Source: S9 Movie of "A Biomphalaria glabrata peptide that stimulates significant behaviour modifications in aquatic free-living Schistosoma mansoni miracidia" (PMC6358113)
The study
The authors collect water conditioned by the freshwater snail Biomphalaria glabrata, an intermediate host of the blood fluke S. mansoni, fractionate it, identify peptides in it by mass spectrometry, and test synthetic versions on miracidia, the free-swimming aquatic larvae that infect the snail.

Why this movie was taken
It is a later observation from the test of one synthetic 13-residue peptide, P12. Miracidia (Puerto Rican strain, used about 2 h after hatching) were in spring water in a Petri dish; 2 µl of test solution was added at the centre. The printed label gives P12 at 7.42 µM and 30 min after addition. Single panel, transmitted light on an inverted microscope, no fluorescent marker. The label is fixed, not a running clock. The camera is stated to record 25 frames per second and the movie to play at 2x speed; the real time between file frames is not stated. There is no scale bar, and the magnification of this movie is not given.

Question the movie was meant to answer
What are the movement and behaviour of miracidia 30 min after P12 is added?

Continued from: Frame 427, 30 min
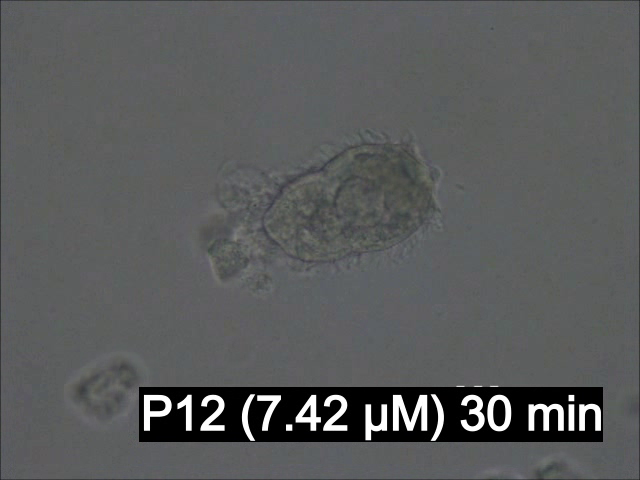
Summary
A miracidium normally swims by beating cilia on its epidermal plates, while circular and longitudinal muscles reshape a body of nearly constant volume. Here, one plump, waisted larva stayed in place throughout but kept moving. The label stays at 30 min and the frame interval is unknown, so only the order of events can be given.

Its broad, probably anterior, end went repeatedly through the same views: a smooth dome, a pale-rimmed knob, a faint circle, a bright bead and a nearly flat face, then the same stages in reverse. The dome returned about every 100 to 110 frames, with smaller swings between. The knob could be followed while its contrast reversed, and loose debris stayed in focus, so the front end probably rocked through the focal plane, carrying a papilla that often stayed out. Outline length changed by about a tenth. Some of this is probably foreshortening, but changes in width suggest that muscles also shortened and lengthened the body. The narrow end and its clumps slid back and forth together by several percent of body length. Cilia persisted, and those around the broad end kept changing position, yet there was no sustained swimming.

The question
Partly answered. At 30 min in P12, this larva is alive and active but does not swim away: it rocks and reshapes its front end in place. The papilla shows as a knob or bead when that end lies near the focal plane, and is hidden when the end looks domed or flat. The narrow end returns to within a few percent of body length of its starting place, while loose debris does not move.

The movie shows one larva, without an untreated comparison, so it cannot show that P12 caused this, how common it is or whether it is reversible. A companion movie at a hundredfold lower dose, also at 30 min, shows mostly slender larvae that can shorten and extend, with clumps at the blunt end; it is not an untreated control. Beat frequency cannot be measured here.

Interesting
1. Cilia around the broad end change position from frame to frame even when the body is held, whereas those beside the narrow end barely move. Ciliary activity may be regional, weak or uncoordinated, or attached material may add drag. I am fairly confident of the regional difference, not its cause. High-speed imaging of beat frequency with P12, scrambled peptide and water, followed by washout, would test this.

2. The front end rocks in repeated cycles. Alternating longitudinal contraction, ciliary thrust on a loaded body or a partial roll could drive it, and true papilla eversion may be superimposed. I am fairly confident of the tilt, but unsure of the driver and function. Fast focal stacks, with cycle counts in P12 and controls, would separate tilt from eversion.

3. Clumps move with the narrow, probably posterior, end. They may be shed ciliated plates, secretion, leaked tissue or sticky debris. Early plate release can follow when swimming is suppressed in other treatments [PMC3040701], but clumps also occur at the lower P12 dose. Attachment is likely; identity is uncertain. Tubulin and gland-product staining, viability dye and following the larva for hours could separate these possibilities.

